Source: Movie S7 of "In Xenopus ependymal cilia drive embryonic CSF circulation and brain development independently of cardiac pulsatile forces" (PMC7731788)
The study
The authors image the brain ventricles of living Xenopus tropicalis embryos and tadpoles with optical coherence tomography (OCT), a label-free cross-sectional method, and test how cilia and the heart contribute to movement of cerebrospinal fluid (CSF).

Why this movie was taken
It tests the role of cilia in the fourth ventricle. A wild-type stage 49 tadpole, embedded in agarose, is shown in the mid-sagittal plane, focused on the fourth ventricle choroid plexus, which the paper describes as having projections. Polystyrene microbeads were injected to make fluid movement visible, because few natural particles remain at this stage. Left panel: before nickel chloride (NiCl2 6H2O) injection; right panel: after. Nickel chloride is used to block ciliary beating. Grey level is OCT signal; there is no fluorescent marker. Beads are not labelled in the frames, and OCT images also contain speckle. The number at lower left (0 to 499) appears to be a frame counter; real time is not stated. Scale bars 50 µm.

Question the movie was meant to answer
Does particle movement near the fourth ventricle choroid plexus differ before and after nickel chloride, and if so, how?

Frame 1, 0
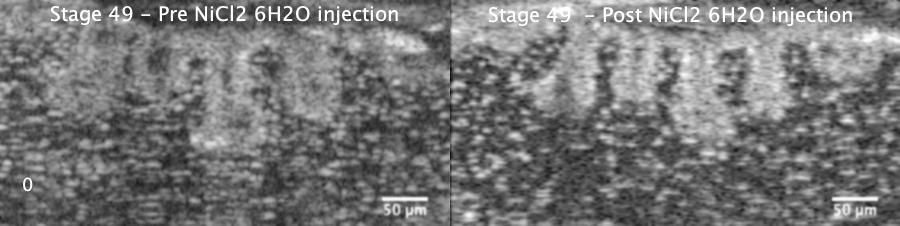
The fourth ventricle choroid plexus hangs from the hindbrain roof into the CSF, and both panels cut through it as a row of finger-like projections with fluid-filled clefts between them. In vertebrates generally, each projection is a sheet of secretory epithelium over a vascular core, and it helps produce CSF. In Xenopus laevis tadpoles this plexus carries multiciliated cells [PMC3848805], so beating on its surface could drive currents close to the tissue, while the heartbeat could push tissue and fluid back and forth. Nickel inhibits ciliary beating, probably by acting on axonemal dynein, so comparing the panels asks how much of the bead transport near the plexus depends on cilia. OCT resolves neither cilia nor their beat here; the injected beads have to report it.

At this first time point, the projections keep their overall arrangement after nickel, so the treatment has not grossly collapsed the plexus, although they look narrower and lack the dark cores seen before. A slightly different imaging plane could explain that as easily as shrinkage. Scattering spots fill the open CSF and the clefts in both conditions. Before nickel, many spots in the open fluid are drawn out sideways. Fast flow during the scan could stretch beads this way, but speckle also makes such shapes, so one frame cannot establish flow or its loss.

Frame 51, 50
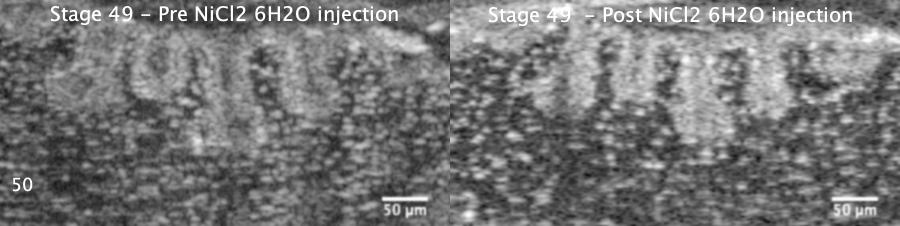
Before nickel, the CSF streams past the choroid plexus as a directed current. Beads under the projections travel toward the broad end projection at about 4 µm per counter step, and fluid leaves the cleft beyond the longest projection for the open ventricle at about 9–10 µm per step. The bead pattern stays recognisable for only a few steps, so it looks wholly replaced between widely spaced frames. After nickel, the beads in the open fluid and clefts keep their places with small changes, including a bright scatterer deep below the plexus. This strengthens the idea that cilia drive most of the transport. Without real time the speeds cannot be put in seconds.

The tissue stays put in both conditions: each projection, tracked as a whole, holds its position within about a micrometre, no more than measurement noise. Before nickel, its outline breaks up from frame to frame because speckle and passing beads obscure a faint edge. After nickel, the clefts keep their widths. Neither panel therefore shows the plexus pulsing, which means tissue movement is an unlikely pump here, but it does not tell us whether the heart is beating.

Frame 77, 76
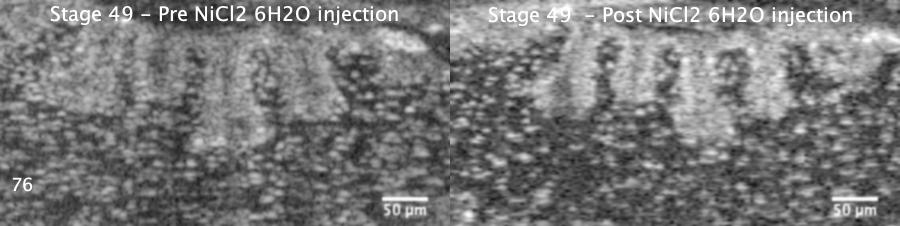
Before nickel, the choroid plexus stands still while the CSF keeps streaming beneath it toward the broad end projection, again at about 4 µm per counter step. The rounded projection with a darker centre, probably a section through its core, seems to lose that centre, and the projection beyond the longest one seems to broaden and slant. Averaged over neighbouring frames, however, both keep the same outline and the same core, so the changes come from speckle and beads crossing a faint tissue edge rather than from sway or remodelling. A stationary plexus with fluid sliding past it is what a ciliated surface would produce; a pulsing plexus would have to move to push fluid.

After nickel, the projections and clefts keep their outlines, the deep bright scatterer remains in place, and the beads around them change only slightly. Weak transport with unchanged tissue behaviour points toward loss of ciliary drive. The heartbeat is not measured, so reduced cardiac output cannot be excluded.

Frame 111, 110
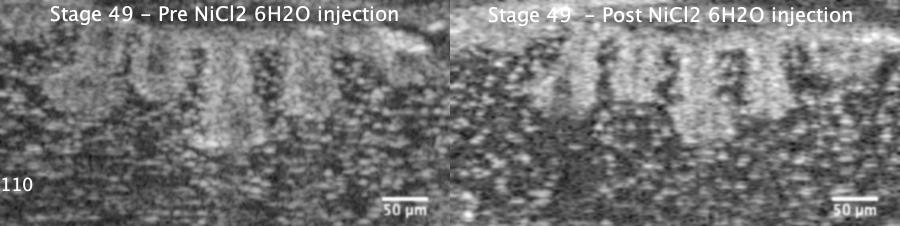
Before nickel, the CSF keeps flowing in the same direction under a choroid plexus that does not measurably move. The projection with the darker centre is easy to see again, but its outline and core are in the same place as before, so its clarity depends on speckle and on beads around it. Below the end projection, discrete bead-like spots give way to fainter, sideways streaks. The current there still carries beads at about 4 µm per counter step, so the streaks are better explained by fewer beads in the plane or by speckle than by a marked acceleration.

After nickel, the projections and clefts hold their form, and the deep bright scatterer is still in place, as expected if CSF transport is weak without ciliary beating. The dim zone beneath the projection at one end is probably at least partly an OCT shadow, so it need not be bead-free fluid. The longer, equally bright projection nearby casts no such zone, however, so tissue thickness alone does not account for it. The contrast between conditions persists, and a ciliary cause fits it well, though cardiac output is not measured.

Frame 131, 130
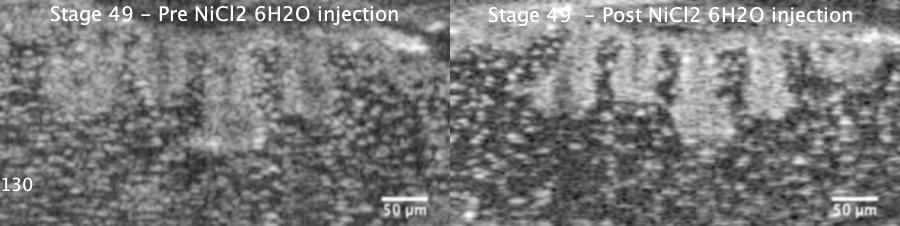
Before nickel, the CSF current under the plexus continues at about 4–5 µm per counter step toward the end projection, and beads also leave the cleft beyond the longest projection quickly. The projection with the dark core has a less distinct outline in the single frame, but it does not move. The bright tip of the longest projection also stays at its depth, so fluid slides past fixed tissue. Discrete spots have returned to the fluid below, so the fainter streaks of the last interval were transient and reflect how many beads happen to cross the plane rather than a lasting change of flow.

After nickel, the projections and the deep bright scatterer hold their positions, but the finer spot pattern just beneath the plexus changes slightly. Transport is therefore weak rather than absent; Brownian motion or a slow residual drift could supply the movement. Loss of ciliary drive remains the favoured, but unproven, explanation for the difference.

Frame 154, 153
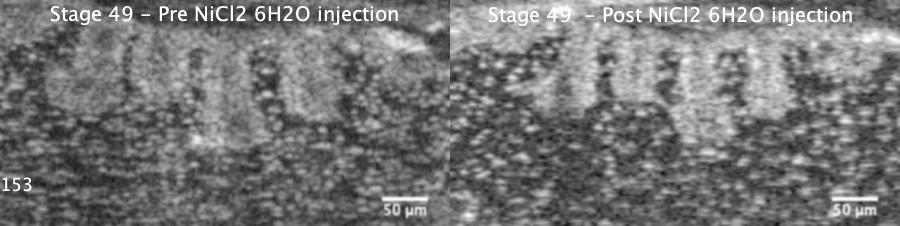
Before nickel, CSF movement is uneven around the choroid plexus, and the cleft beside the longest projection is one of the faster places. Fluid leaves the lower part of that cleft toward the open ventricle at about 9–10 µm per counter step, then turns toward the end projection, beneath which it slows to about 4 µm per step. Narrow clefts should slow flow by viscous drag, so fast outflow here suggests that the cleft walls themselves drive it, as ciliated epithelium on both sides could. The rounded, bead-like spots in the cleft and the sideways-drawn ones below it show that spot shape is a poor guide to speed; elongated spots occur after nickel too.

The untreated projections appear to blur and sharpen, and the cleft to widen and narrow, but only because beads and speckle change along a fixed edge.

After nickel, the projections, clefts, beads and deep bright scatterer barely move, so the clefts lose their rapid renewal along with the open fluid. Lost ciliary drive would explain both.

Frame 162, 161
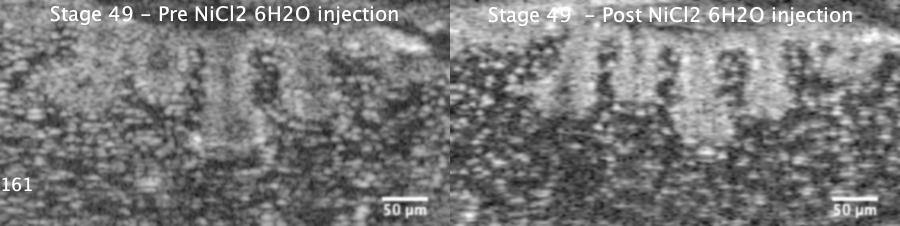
Before nickel, the CSF carries beads along a choroid plexus that stays fixed. Over these few counter steps the current can be followed: from one step to the next much of the bead pattern survives but is displaced, by about 4–5 µm toward the broad end projection under the row and by about 10 µm out of the cleft beyond the longest projection. After a few steps it is no longer recognisable. A one-way current, with no return stroke visible in it, fits ciliary pumping better than the to-and-fro push of a pulsing tissue. Only the in-plane part of the flow is measured.

The untreated projections seem to change shape, with one becoming broad and slanted and the dark-cored one sharpening, but their averaged outlines are unchanged. Speckle and beads at a low-contrast edge are enough to produce this.

After nickel, the deep bright scatterer and nearly all of the spot pattern in the clefts and near the plexus persist, consistent with residual jiggling and very little net transport.

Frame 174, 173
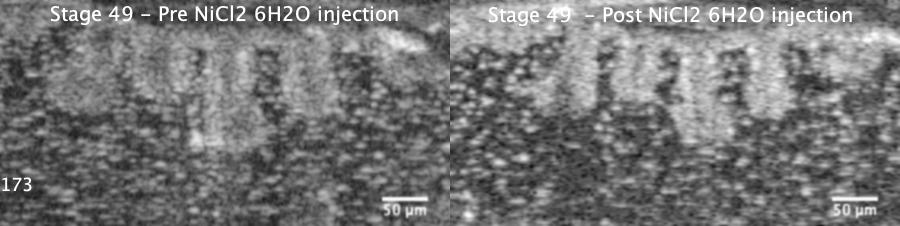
Before nickel, the CSF current keeps running past a stationary choroid plexus, but it does not move equally everywhere. A pair of bead-like spots just below the far corner of the longest projection stays nearly in place over several successive counter steps (163–166), while fluid leaving the neighbouring cleft moves about 9–10 µm per step and fluid under the end projection about 4 µm. Slow patches next to fast ones are expected where a stream leaves a cleft and turns along the tissue, sheltering fluid behind the projecting tip. Against the end projection's outer side, beads pass at about 11–12 µm per step, so rapid transport reaches right up to the epithelium, where cilia would act.

The end projection and the dark-cored one look sharper or fainter from frame to frame without moving, and no rhythm in the tissue stands out that could be matched to a heartbeat.

After nickel, the projections and the deep bright scatterer stay in place, while bright spots just below the longest tip fade. That is consistent with slow bead drift or jiggling out of plane, so transport is reduced rather than abolished.

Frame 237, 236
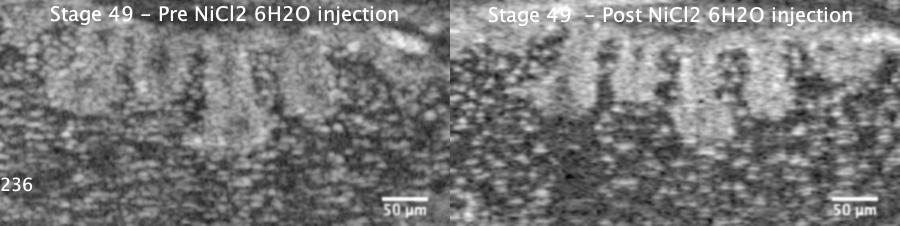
Before nickel, the choroid plexus stays fixed within a CSF current that keeps its direction and speed. Beads beneath the end projection still move about 4 µm per counter step toward that end, and the cleft beyond the longest projection still empties toward the ventricle at about 9–10 µm per step. Such constancy over this long interval suggests a continuous drive, as expected from many cilia beating together, rather than occasional surges. The projections look poorly defined midway and sharper now, with a dark core near the longest one's tip and in its neighbour. Those cores are standing parts of the tissue, probably vessels or stroma, that show more or less clearly as speckle changes; the cleft has not narrowed and the longest projection has not tilted.

After nickel, the projections and deep bright scatterer hold their positions while finer spots reshuffle slightly and those under the longest tip brighten again. The reduced transport therefore persists, consistent with lost ciliary drive.

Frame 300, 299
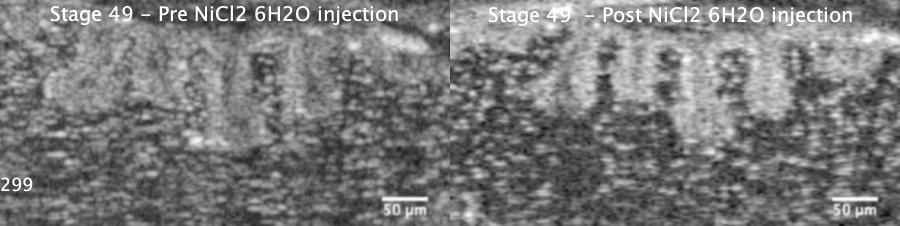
Before nickel, the choroid plexus stays anchored while the CSF around it keeps being exchanged. A small dark core inside the end projection holds the same place, so it is real structure, perhaps a vessel, rather than speckle. Along that projection's outer side, fluid streams down and away from the row at about 10–12 µm per counter step, and beneath it at about 4 µm per step. The fastest flow measured thus hugs an epithelium that does not shift, which fits ciliary drive better than bulk tissue movement.

A bright rim appears on the outer side of the end projection only now. It was absent one step earlier and lies in this fast stream, so it is most likely a bead, or a cluster of beads, passing the surface. The longest projection's bright tip is at its usual depth and the cleft beyond it keeps its width.

After nickel, the projections, the deep bright scatterer and much of the spot pattern in the clefts persist, while finer spots below change modestly. Transport remains weak.

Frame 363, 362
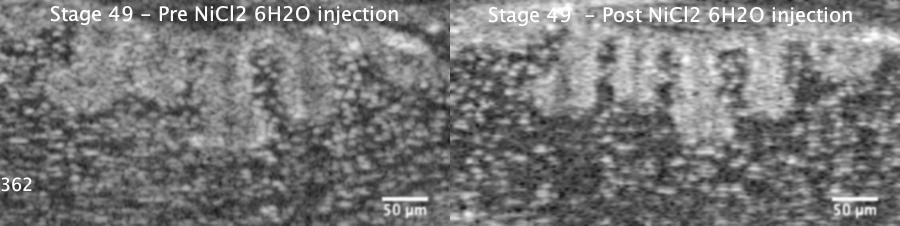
Before nickel, the choroid plexus keeps one shape while the CSF around it is continually replaced. The projection beyond the longest one looks straight-sided in some frames and bulbous in others, and the longest one's darker-centred tip comes and goes. Yet the projections' small apparent movements are no larger than noise and are not shared between neighbours, as they would be in a common pulse, sway or movement of the animal. The appearances come from beads and speckle at the tissue margins. The bright rim noted on the end projection is gone by the next counter step, so it was a passing bead or speckle rather than epithelial structure. The current keeps its course, at about 4 µm per step beneath the end projection and about 10 µm per step out of the cleft beyond the longest one.

After nickel, the projections stay in place and finer spots below reshuffle modestly. Weak residual transport therefore persists, consistent with blocked cilia, although the heartbeat is not measured.

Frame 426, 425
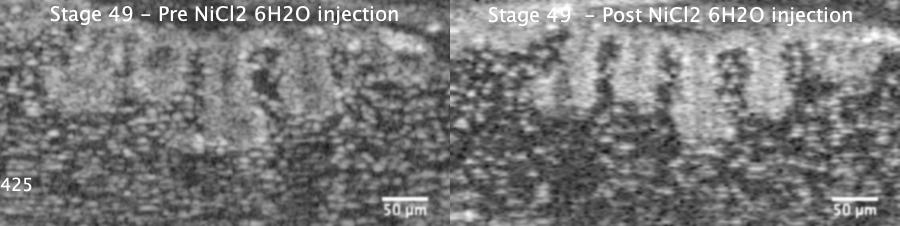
Before nickel, fluid renewal extends into the clefts, and bead-poor pockets make it visible. Around 384–385, dark fluid with few beads fills the cleft beyond the longest projection and also the space on the far side of the next projection. By 389 the dark patch in the cleft lies nearer its mouth, and beads occupy the upper part. Another bead-poor pocket forms in the same cleft at 424–425. The tissue on either side stays fixed, so this is moving fluid, not a different part of the cleft brought into view; the path agrees with the outflow of about 9–10 µm per counter step measured there. Bead-poor fluid probably enters from outside the imaging plane. Beneath the end projection the current continues at about 4 µm per step.

After nickel, the projections and the deep bright scatterer stay in place, and the clefts keep a similar arrangement of spots throughout the interval. This fits poor fluid renewal without ciliary drive; the heartbeat is not measured.

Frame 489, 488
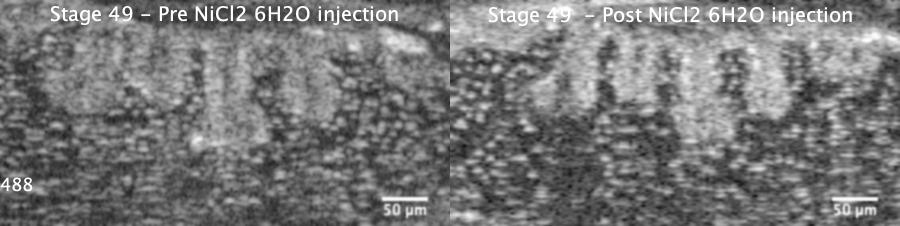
Before nickel, the CSF is still renewed around and between the choroid plexus projections, while the tissue itself stays fixed. The bead-poor pocket beyond the longest projection stretches toward the cleft mouth at 427–428 and is breaking up by 430, so that fluid is exchanged within a handful of counter steps, in keeping with the outflow measured there. The dark-cored projection appears rounded, then slanted, and the cleft's outline looks different, but neither has moved; beads and speckle alter how their edges show. The longest projection's bright tip remains at its depth. Below the end projection, beads still travel about 4 µm per step toward that end.

After nickel, the same projections, the deep bright scatterer and the rows of spots in the clefts persist, with modest reshuffling below. Bead transport near the plexus is therefore greatly reduced, not abolished, as expected if cilia supply most of the drive. Neither cilia nor heartbeat is measured here, so a cardiac contribution is not excluded by this movie alone.

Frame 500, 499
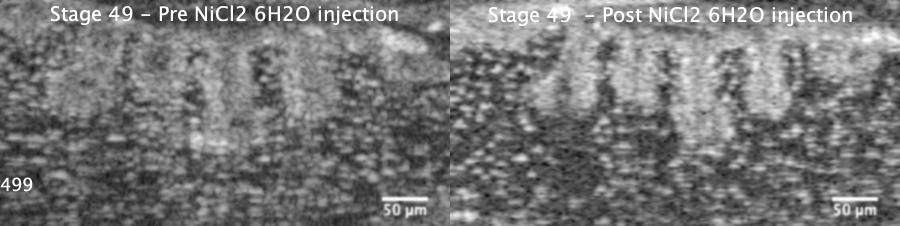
Before nickel, the CSF current under the choroid plexus runs to the end of the movie past tissue that does not move. The longest projection's bright tip varies in brightness but stays at its depth. A dark, bead-poor strip lies under the end projection for several counter steps and then breaks up. It is probably bead-poor fluid carried in the current, since beads around it still move about 4 µm per step and the tissue margin above it is fixed. The cleft beyond the longest projection looks wider where it holds few beads, but its walls are where they were.

After nickel, the projections and the spot rows in the clefts persist, with finer reshuffling below. Across the movie the bead pattern has drifted by at most about 9 µm, a distance that untreated fluid in the comparable place covers in two or three steps. The movie therefore supports strongly reduced, not abolished, bead transport, probably through lost ciliary drive. The heartbeat is not measured, but with the plexus equally still in both conditions, tissue pulsation is an unlikely source of the lost flow.

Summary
The fourth ventricle choroid plexus hangs as finger-like projections into the CSF. It helps produce CSF in vertebrates generally, and in Xenopus laevis tadpoles it carries multiciliated cells [PMC3848805].

Before nickel, the CSF ran past the plexus as a steady, directed current throughout the movie (counter 0–499; real time unknown). Beads under the row moved toward the broad end projection at about 4 µm per step, fluid left the cleft beyond the longest projection at about 9–10 µm per step, and fluid along the outer side of the end projection moved at about 10–12 µm per step. Bead patterns stayed recognisable for only a few steps. Bead-poor pockets passed through the cleft near 384–389 and 424–430. The projections did not measurably move; their changing outlines in single frames were speckle and passing beads on a faint edge.

After nickel, the projections and clefts stayed equally fixed, a deep scatterer kept its place to the end, and bead patterns persisted for tens of steps. The remaining drift was at most about 9 µm over the whole movie, with slow reshuffling.

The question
Yes, particle movement differs. Before nickel it is fast, one-directional and reaches into the clefts; afterwards net drift is smaller by a factor of roughly a hundred or more, if both panels share the same time step. Consecutive frames show this best (for example 153–173): untreated patterns shift each step, whereas treated ones stay put. The pockets near 384 and 425 show renewal of a cleft, and the retained deep scatterer at 499 shows that the difference lasts. Flow out of the plane and absolute speed are not measured.

Lost ciliary drive is the likely cause. In a companion movie without beads, flicker at the surface of the projections disappears after nickel, where the authors label paralysed cilia. In another, circular bead paths in the fourth ventricle continue after cardiac ablation at stage 46. In Xenopus laevis, CSF flow was reported to be independent of the heartbeat under one anaesthetic, whereas an earlier study with another had found slower flow when the heart slowed [PMC3848805]. This movie measures neither cilia nor heart and shows one animal.

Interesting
1. Fluid leaves the cleft beyond the longest projection faster than it moves beneath the end projection. Ciliated walls on both sides may flush the cleft and refresh fluid against the secretory epithelium. Confidence: high for the outflow in this plane, low to moderate for its purpose. Test: follow sparse beads or dye washout in three dimensions, and map cilia by acetylated tubulin staining.

2. Before nickel, the dark core of the projection next to the end one flickers from step to step more than the surrounding wall. It may be a vessel with flowing blood, although low signal there adds noise. No matching core is visible after nickel, perhaps because the plane differs or because the vessel has changed. Confidence: moderate for the flicker, low for blood flow. Test: label blood and record heart rate and vessel flow before and after nickel, with vehicle injection.

3. Slow bead drift remains after nickel. It could be incomplete ciliary block, secretion by the plexus, or slow settling. In ciliary morphants of Xenopus, flow in the fourth ventricle near the plexus was diminished but not lost, and secretion was suggested as a source [PMC6470164]. Confidence: high that it is there, low about cause. Test: block secretion as well as cilia.

4. A dim zone lies beneath the end projection after nickel from start to end. An OCT shadow is the simpler reading, though the longest projection casts none; bead-poor fluid is the alternative. Confidence: high that it is there, low about cause. Test: change the imaging angle.

